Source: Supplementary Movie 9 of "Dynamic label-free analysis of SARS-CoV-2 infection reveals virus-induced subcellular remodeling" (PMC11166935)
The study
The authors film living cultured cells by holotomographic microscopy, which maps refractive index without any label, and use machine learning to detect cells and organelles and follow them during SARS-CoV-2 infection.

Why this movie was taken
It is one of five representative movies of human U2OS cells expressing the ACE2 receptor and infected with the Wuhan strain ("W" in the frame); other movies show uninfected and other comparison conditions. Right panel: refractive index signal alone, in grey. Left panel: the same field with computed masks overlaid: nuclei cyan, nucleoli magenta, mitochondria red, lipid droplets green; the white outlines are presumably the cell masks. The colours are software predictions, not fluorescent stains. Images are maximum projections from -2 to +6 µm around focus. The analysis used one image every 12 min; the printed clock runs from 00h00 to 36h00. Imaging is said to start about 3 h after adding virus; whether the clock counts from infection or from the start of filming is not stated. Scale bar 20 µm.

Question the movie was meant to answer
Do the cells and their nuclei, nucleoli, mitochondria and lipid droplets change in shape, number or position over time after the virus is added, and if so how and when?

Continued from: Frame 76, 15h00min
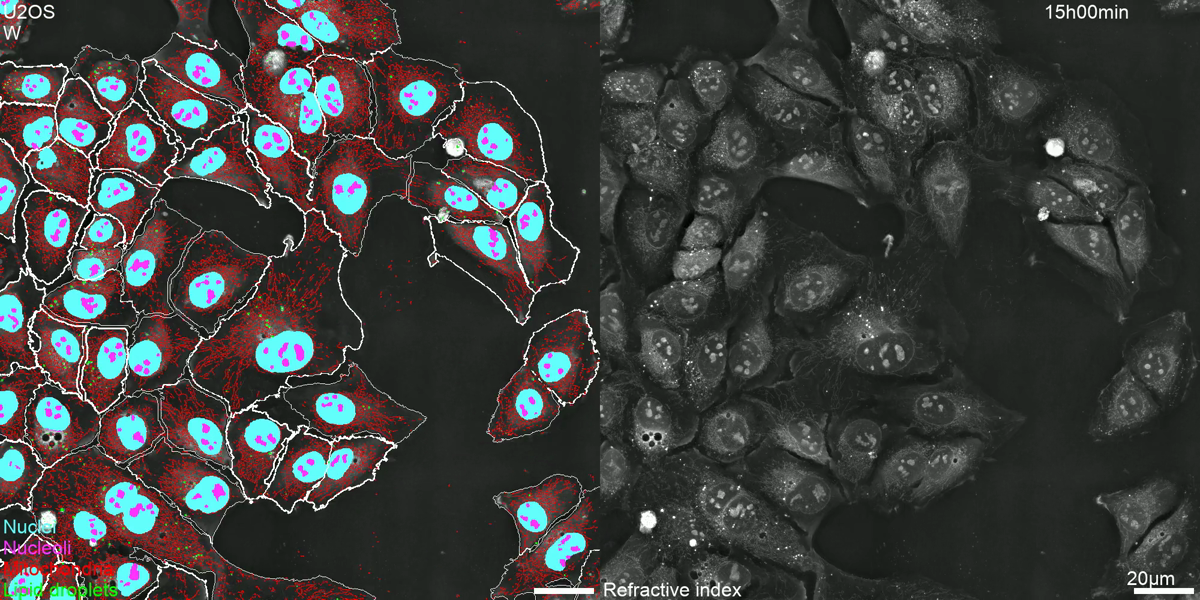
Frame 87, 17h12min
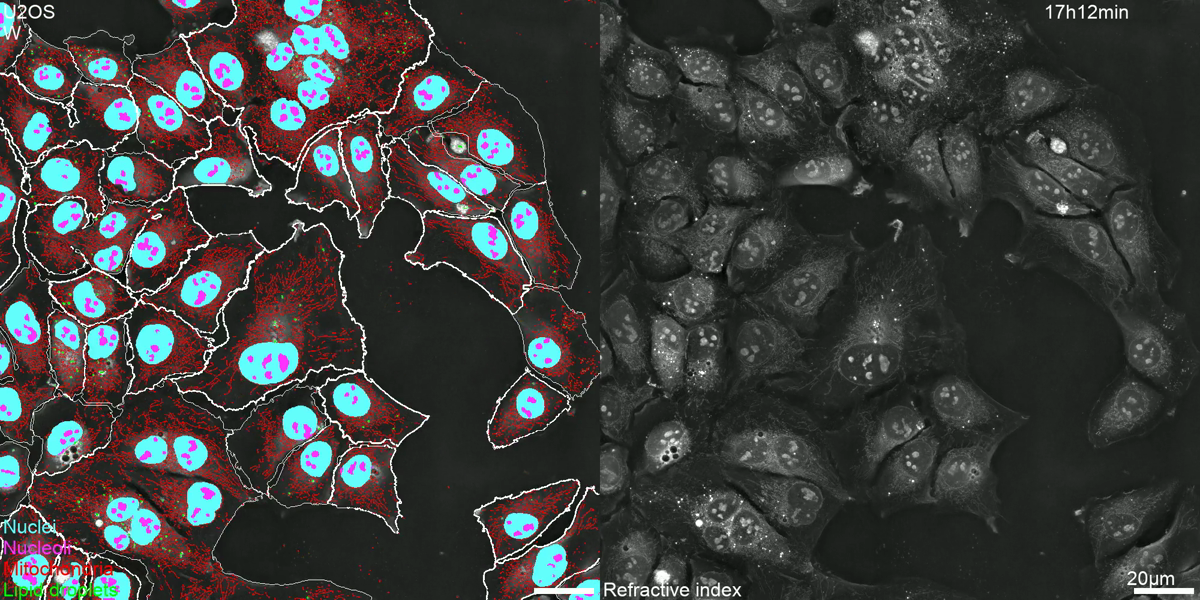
Cell-cell fusion is now the strongest infection signature, although division continues. In the upper colony, the three-nucleus cluster recruits more nuclei: the outline between it and the nuclei above is gone by 15h24, about six are bunched in one chain by 15h48, and by 17h12 at least seven lie under one outline, including one from a neighbour below that was outlined separately at 16h12. No mitosis here explains that gain, so this is a growing syncytium. Bright granules fill the cytoplasm between nuclei, perhaps lipid droplets or endomembranes gathered with them, and a few small low-index vacuoles now dot it. The lower syncytium has tightened into a three-nucleus rosette, and two neighbours just above it now share an outline without a visible boundary, probably a new fusion.

Meanwhile a cell facing the gap is cleaved into two joined spheres at 15h48, and its daughters have mapped nuclei and nucleoli by 16h24. They remain separate, so contact with a syncytium has not yet led to fusion. Nucleoli persist within the syncytia, and mitochondria in the unfused large cell stay threadlike. The vacuolated daughter becomes compact and dense again.

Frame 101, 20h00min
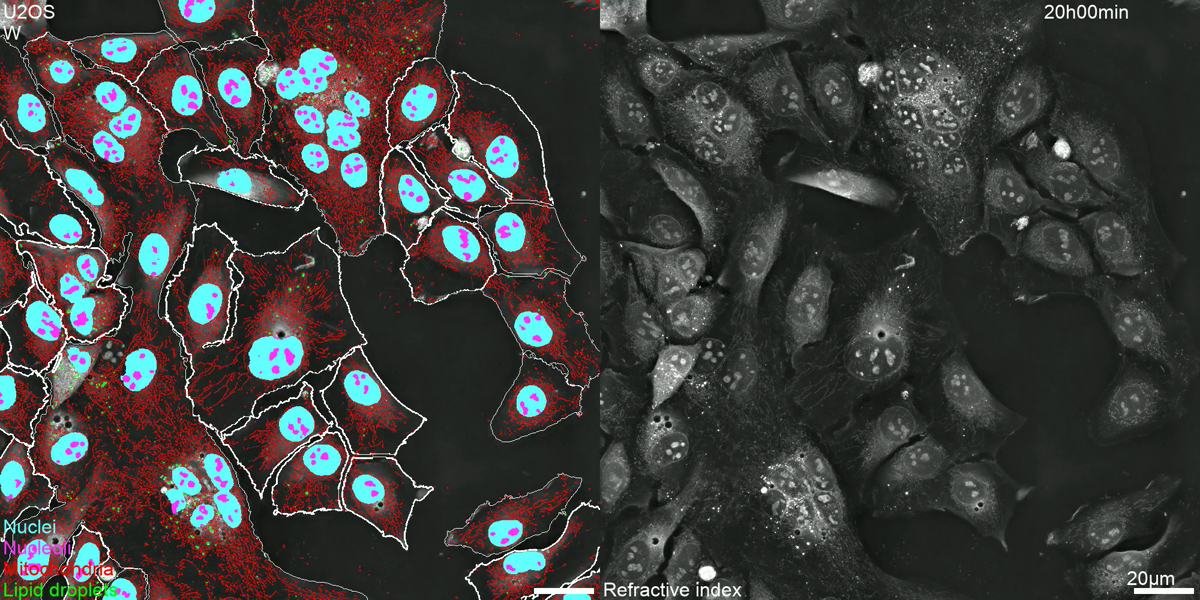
Fusion now spreads in chains, each syncytium drawing in neighbours and gathering their nuclei. In the lower syncytium, the adjacent nuclei join the three-nucleus rosette within about an hour, making at least six by 18h36. By 19h36 its outline runs up into the left colony as boundaries there fade, though some of that mask could span cells merely overlapping.

In the upper-left colony, three nuclei from separate cells at 19h00 converge into a granular cluster by 20h00, probably drawn along microtubules toward pooled centrosomes. The upper syncytium takes in the pair facing the gap, so their earlier separateness reflected timing rather than lasting selectivity.

Nucleoli persist in the clustered nuclei; one nucleus in the enlarged lower syncytium loses its mask, but its nucleoli remain visible, so this is missed detection. The large cell gains a juxtanuclear vacuole around 19h00 while keeping threadlike mitochondria, and a granular left-colony cell shrinks and densifies, perhaps dying. No clear mitosis appears.

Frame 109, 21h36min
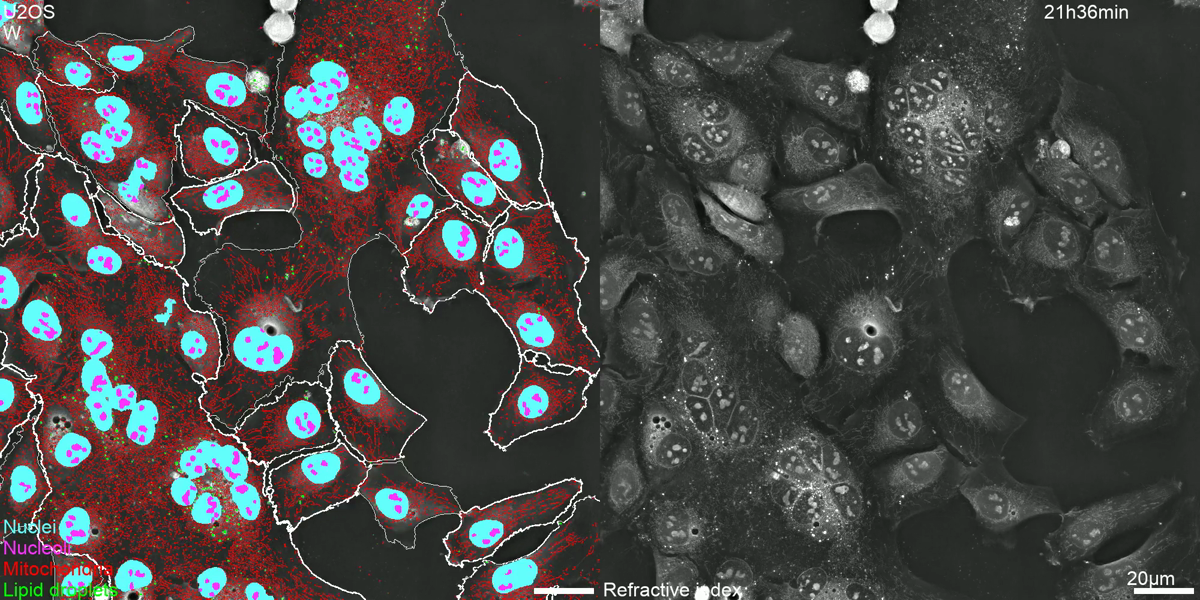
Fusion and division now run side by side. In the left colony, several small neighbours merge by 20h36 into a syncytium whose nuclei form a tight chain. The dense cell I thought might be dying loses its density between 20h12 and 20h36 as its outline vanishes, so it probably fused and its contents were diluted. The upper syncytium takes in the neighbour on its right by about 20h48, and that nucleus drifts toward the cluster. The lower nuclei open into a ring around a granule- and droplet-rich centre, probably a shared microtubule-organising hub.

Mitosis resumes: a spindle-shaped cell rounds by 20h48, is cleaved by 21h00, and its daughters are flattening by 21h24. Another pair of spheres stands at the upper edge. The cell beside the large one rounds by 21h00 and is cleaved by 21h12. Its sisters then part ways: by 21h24 one has become diffuse with no outline of its own against the left syncytium, so it probably fused almost at once, while the other stays dense and bounded.

The large cell keeps threadlike mitochondria and its juxtanuclear vacuole. Its mask joins the upper syncytium, but contact alone could explain that.

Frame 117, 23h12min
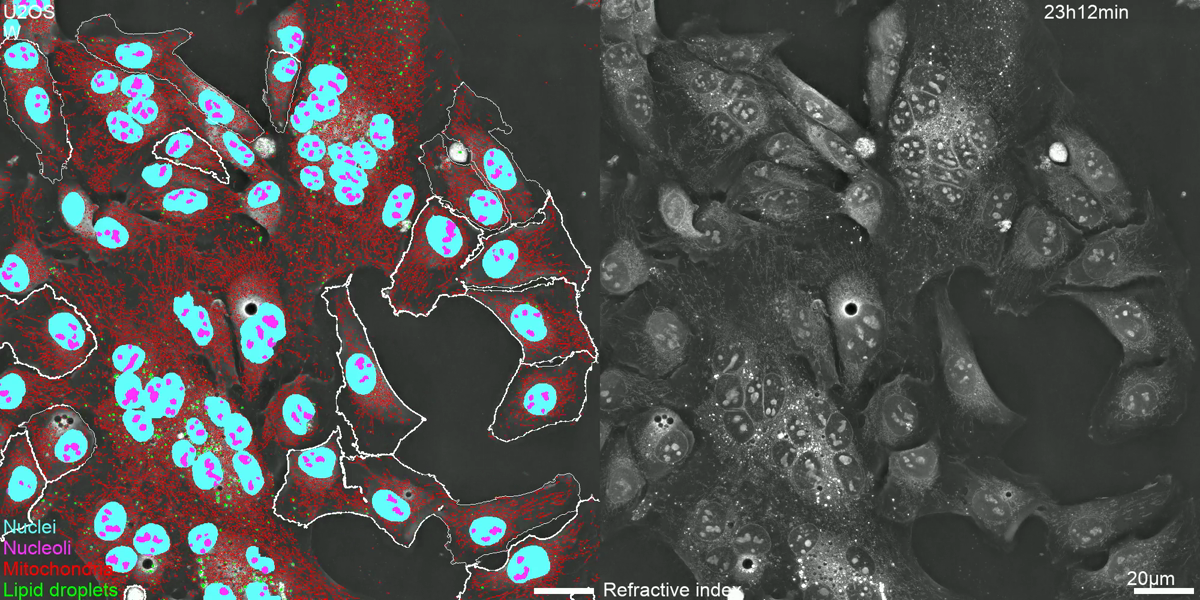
Existing syncytia now converge, so fusion is pooling whole multinucleate groups rather than only adding single neighbours. The lower syncytium's ring of nuclei loosens from about 22h12 and stretches into two rows by 22h36, while the left-colony chain compacts beside it. By 23h12 the two clusters almost touch across granular cytoplasm rich in mapped lipid droplets. Motors probably pull both sets along a reorganised microtubule array. Gathering alone does not account for the droplets: their mapped area across the field rises about 30% in this interval while the cells cover only about 6% more area, so new storage or growth of droplets is likely, though detection could add to it. The upper syncytium probably takes in the small cell below it on its right, whose boundary fades around 23h00 as its nucleus shifts toward the cluster.

Division still succeeds: the left-colony daughters regain mapped nuclei by 21h48, and the upper-edge spheres respread as two nucleated cells by 22h36.

The large cell's vacuole enlarges and its nuclear mask becomes lobed, suggesting deformation or an overlapping second nucleus. Threadlike mitochondria and mapped nucleoli persist in the syncytia, so fusion has not visibly collapsed these organelles.

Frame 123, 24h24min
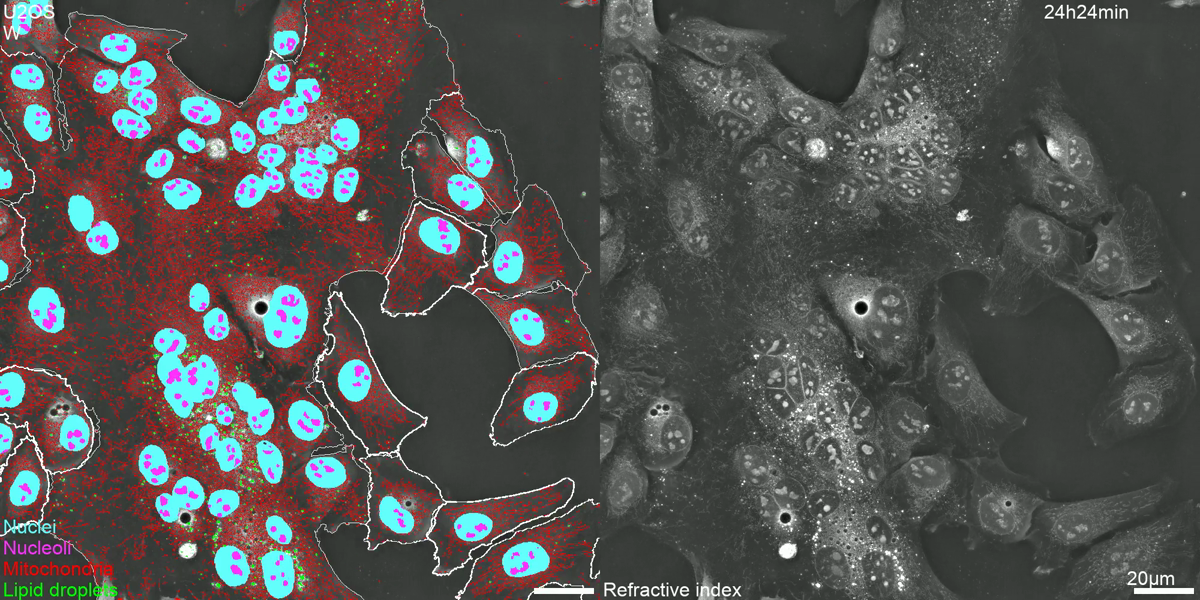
Fusion now probably links the upper syncytium to the upper-left multinucleate group through the slender cells between them. Those cells are dense, tapered and separately bounded at 23h12. Between 24h00 and 24h12 they lose density, their outlines fade and the sharp notch beside them becomes a smooth arc, consistent with membrane merger and a shared cortex under tension. Their nuclei line up across the bridge, while the upper syncytium's right-hand nucleus travels about 15 µm into its cluster.

In the lower colony, the left chain shifts toward the neighbouring nuclear cluster and the lower-edge nuclei move up beside them, forming a near-continuous column with droplet-rich cytoplasm. Motor transport and contraction could both contribute.

The large cell's nuclear mask becomes a smooth oval, weakening my suggestion of a second nucleus, and a cleft still marks its side. A sphere at the left edge may be mitotic, but no cleavage is seen. Mitochondria map as dots at the end even in unfused cells, so imaging could explain this; nucleoli persist.

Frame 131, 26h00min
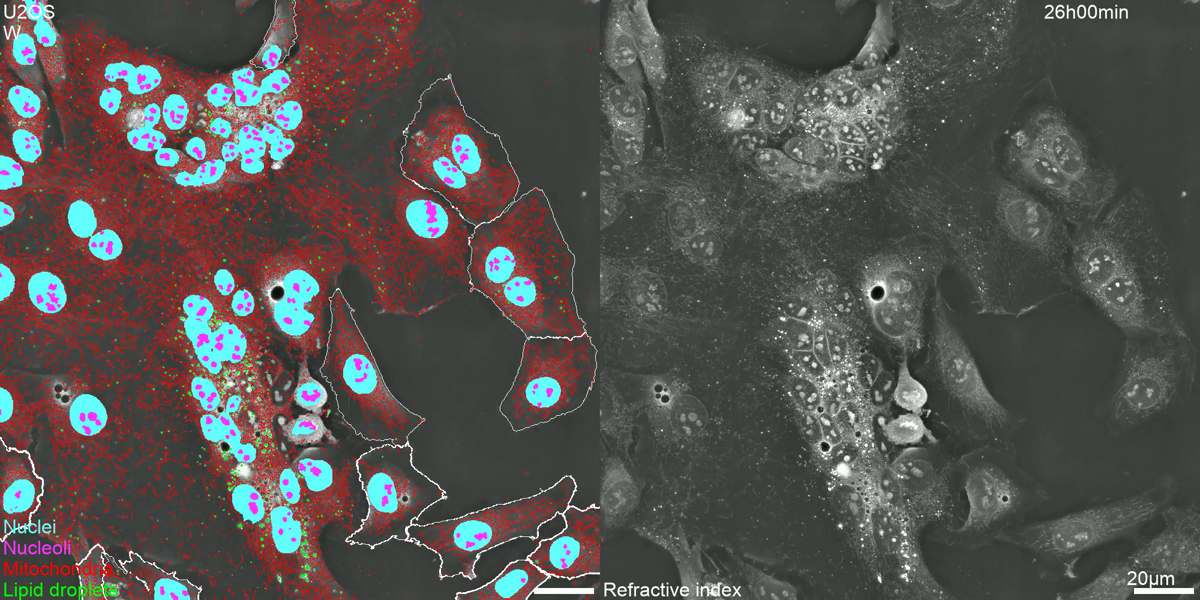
Fusion now reaches the sparse right margin, while the older syncytia compact their nuclei. Two marginal cells, separately bounded at 24h24, share one outline by 25h00, and their nuclei then close from about 22 to 11 µm apart. The pair above them also loses its internal boundary. The cell at the gap's edge blends into the main sheet by 25h12, leaving a taut, arched margin. On the left, the vacuolated cell loses its outline and density by 25h00, probably diluting its contents by fusion; its vacuoles survive.

The upper nuclei gather into one crescent around granular cytoplasm, strengthening the earlier link between the two groups. The lower clusters merge into a narrow column rich in droplets, where the small vacuoles already present in the hub become more numerous.

Division persists beside them. A cell at the lower right margin rounds up by 25h00 and probably divides, as an extra nucleus lies there by 26h00. Just beside the column, an unfused cell balls up by 25h48 and is cleaved by 26h00, so neighbouring a syncytium does not prevent mitosis. The large cell's nuclear mask is lobed again, reopening the question of a second nucleus. Mitochondrial threads persist in the fused sheet.

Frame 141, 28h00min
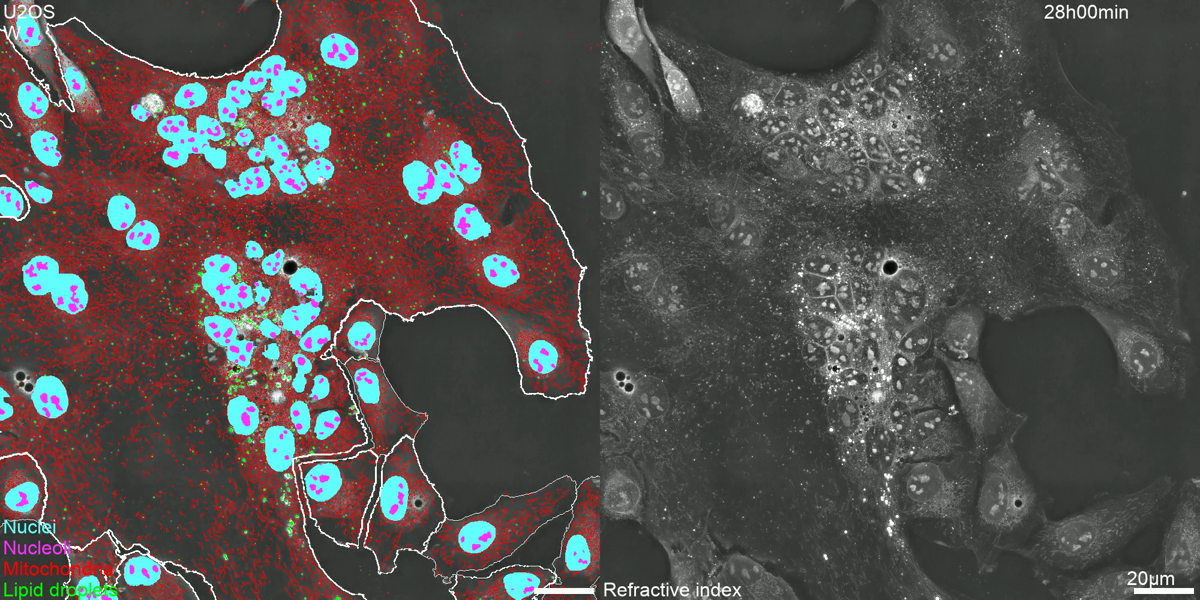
Fusion now consolidates the sheet by drawing in the right margin and the large vacuolated cell. The marginal pairs lose their separate outlines by about 26h36, and an adjacent nucleus closes on the two-nucleus pair to form a three-nucleus cluster by 27h24, which supports real cytoplasmic continuity. The lowest marginal cell shares the outline but its nucleus stays put, so its fusion is less certain. The cleft beside the large cell fades, and its vacuole now caps the lower column. There the nuclei line a granular, droplet-rich centre with small vacuoles, consistent with a shared microtubule hub. In the left sheet, two nuclei converge until they touch.

A cell facing the gap still completes mitosis: it rounds by 26h24, shows a metaphase plate at 26h36, is two spheres by 26h48 and has two nucleated, separately outlined daughters by 27h24. The 26h00 daughters flatten against the column; clefts persist there, so the shared mask may overstate fusion. Nucleoli persist in most clustered nuclei.

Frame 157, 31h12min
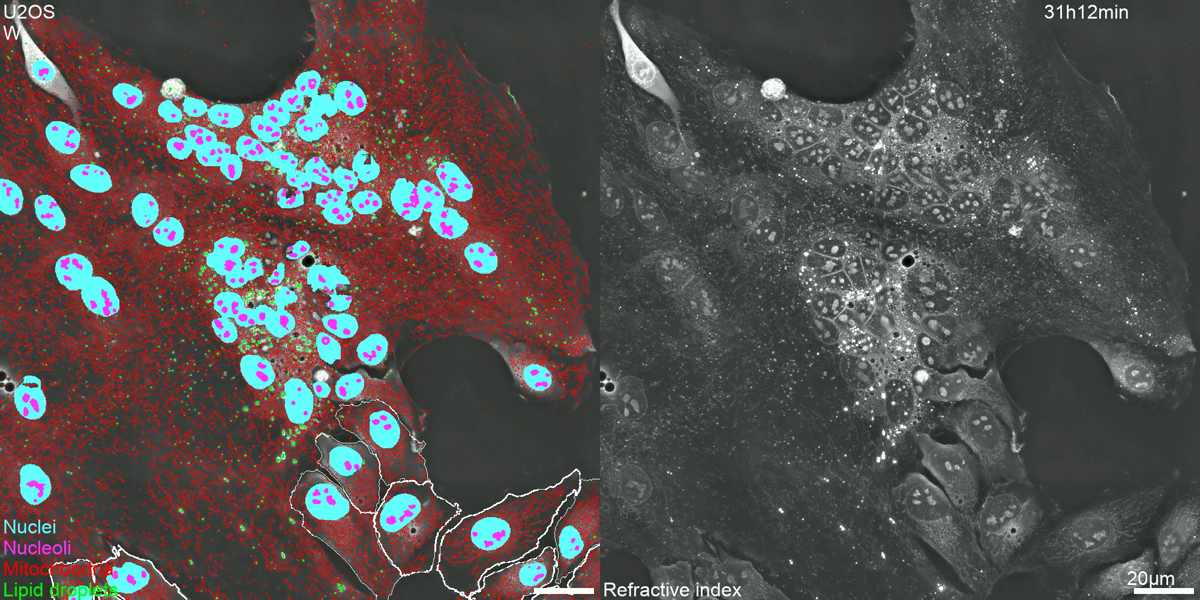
Fusion now recruits holdouts at the sheet's borders, while large nuclear clusters pull together inside it. At the upper left, one of two dense slender cells loses most of its density in a single step between 28h00 and 28h12, which suits sudden mixing of its contents with a shared cytoplasm. Its nucleus rounds, its trailing process thins away, and the nucleus moves roughly 15 to 20 µm toward the upper cluster by 31h12. Its neighbour stays dense, bounded and unfused. A cell at the left edge and another beside the gap fade into the sheet in the same way.

Lipid storage is growing too: mapped droplet area rises about 35% across the interval while the cells cover only about 7% more area. Droplets crowd the lower hub and also scatter through the sheet. The upper nuclei spread rightward as the right-hand cluster moves inward, and by 31h12 the two nearly touch, probably through motor-driven transport toward joined microtubule hubs. Small vacuoles persist in both hubs.

The cells below the column separate along clear clefts and regain their own outlines from 29h36, confirming that the shared mask overstated fusion there. Nucleoli persist in most clustered nuclei, and no clear mitosis is visible.

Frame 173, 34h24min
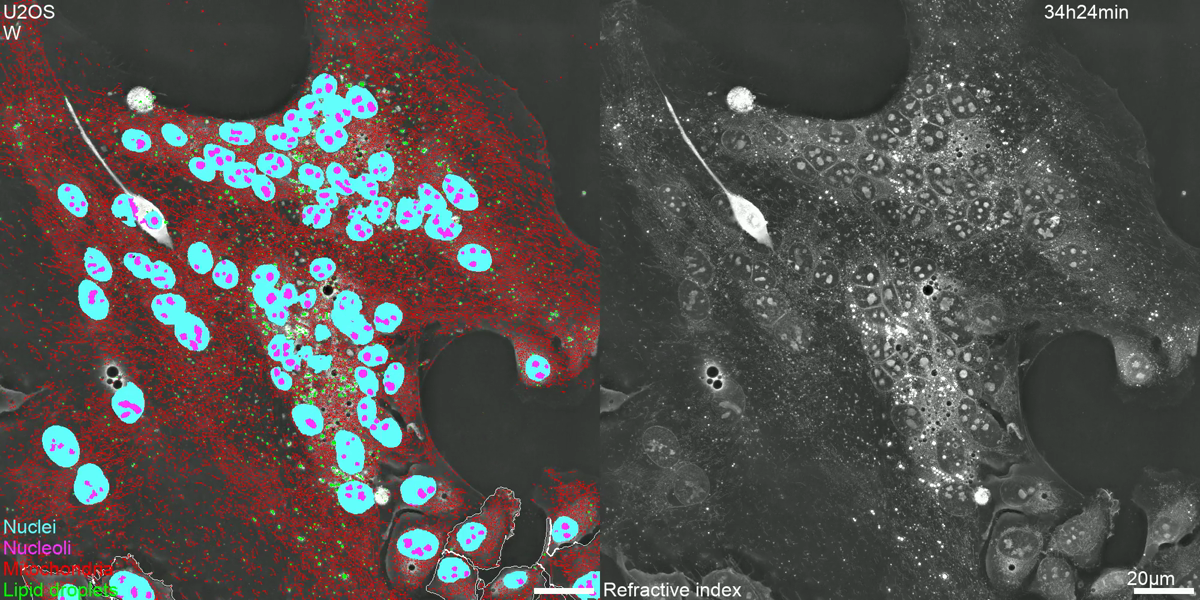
The giant syncytium now pulls its left half inward, and nuclei travel with their surroundings. The abutting left pair moves about 30 µm toward the lower column, and a lower-left nucleus shifts a similar distance with its adjoining vacuoles. Such joint movement suggests cortical contraction or bulk cytoplasmic flow, probably alongside motor transport toward the hub. Nucleoli and mapped mitochondria persist, and mapped lipid droplets gain about another 20% in area without further spread of the sheet.

The dense slender holdout keeps its sharp boundary while its body advances about 60 µm over the sheet, farther than nearby nuclei, drawing out a long tail. It is probably crawling over the syncytium, so contact alone does not ensure fusion; low ACE2 is one possible reason.

Below the column, some clefts close after 31h48 while others stay open. One nucleus there joins the column's base with no cleft left, probably by fusion; others only press against its flank. Farther right, an unfused cell still divides: it is dense and rounded at 33h12, is cleaving at 33h24, is two joined bodies at 33h36, and has two separately outlined daughters with nucleoli by 34h24. Small vacuoles remain in both nuclear hubs, but the syncytium has not collapsed.

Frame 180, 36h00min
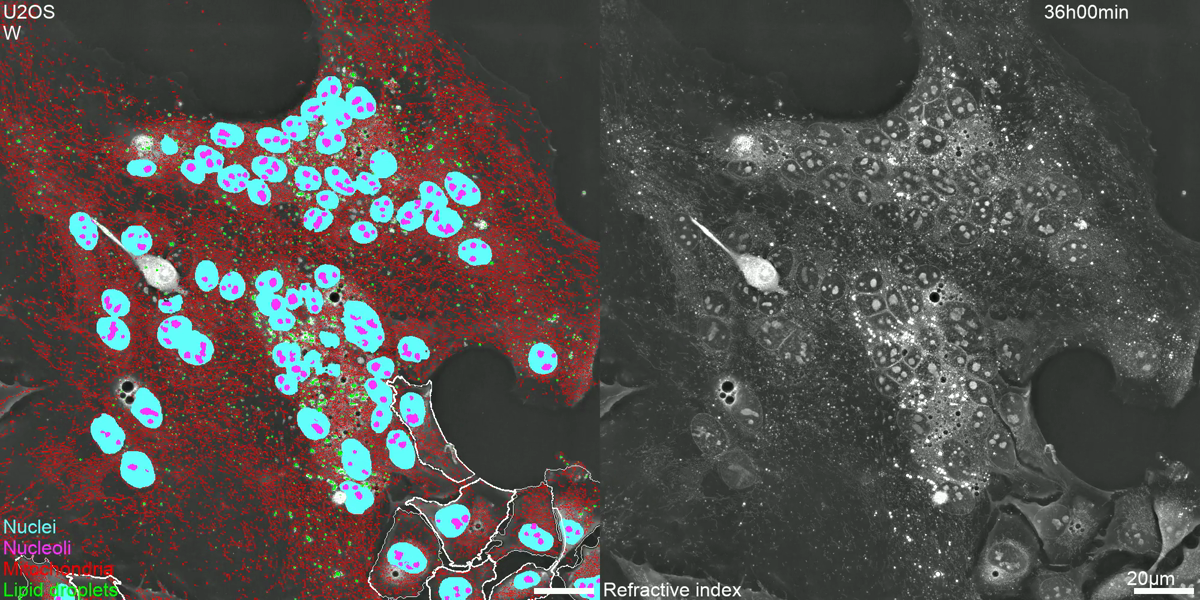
The giant syncytium survives to the end and keeps reeling in its lower-left nuclei: that pair moves about 17 µm toward the column, while the vacuole-bearing nucleus ahead of it moves about 7 µm with its vacuoles. Contraction or flow probably combines with motor transport. The hubs stay compact, and most clustered nuclei keep nucleoli, so fusion has not led to visible nuclear collapse.

The slender holdout pulls in its long tail and its body becomes rounder and less dense, but its edge remains sharp; it is still unfused. The dense lobed ball at the upper gap moves onto the sheet by 35h12 and becomes diffuse, through respreading, fusion or uptake of a corpse.

Cells beneath the column migrate away without a clear mitosis. A cleft opens along the column's right flank and leaves two nuclei outside it, so the cells pressed against that side had probably not fused.

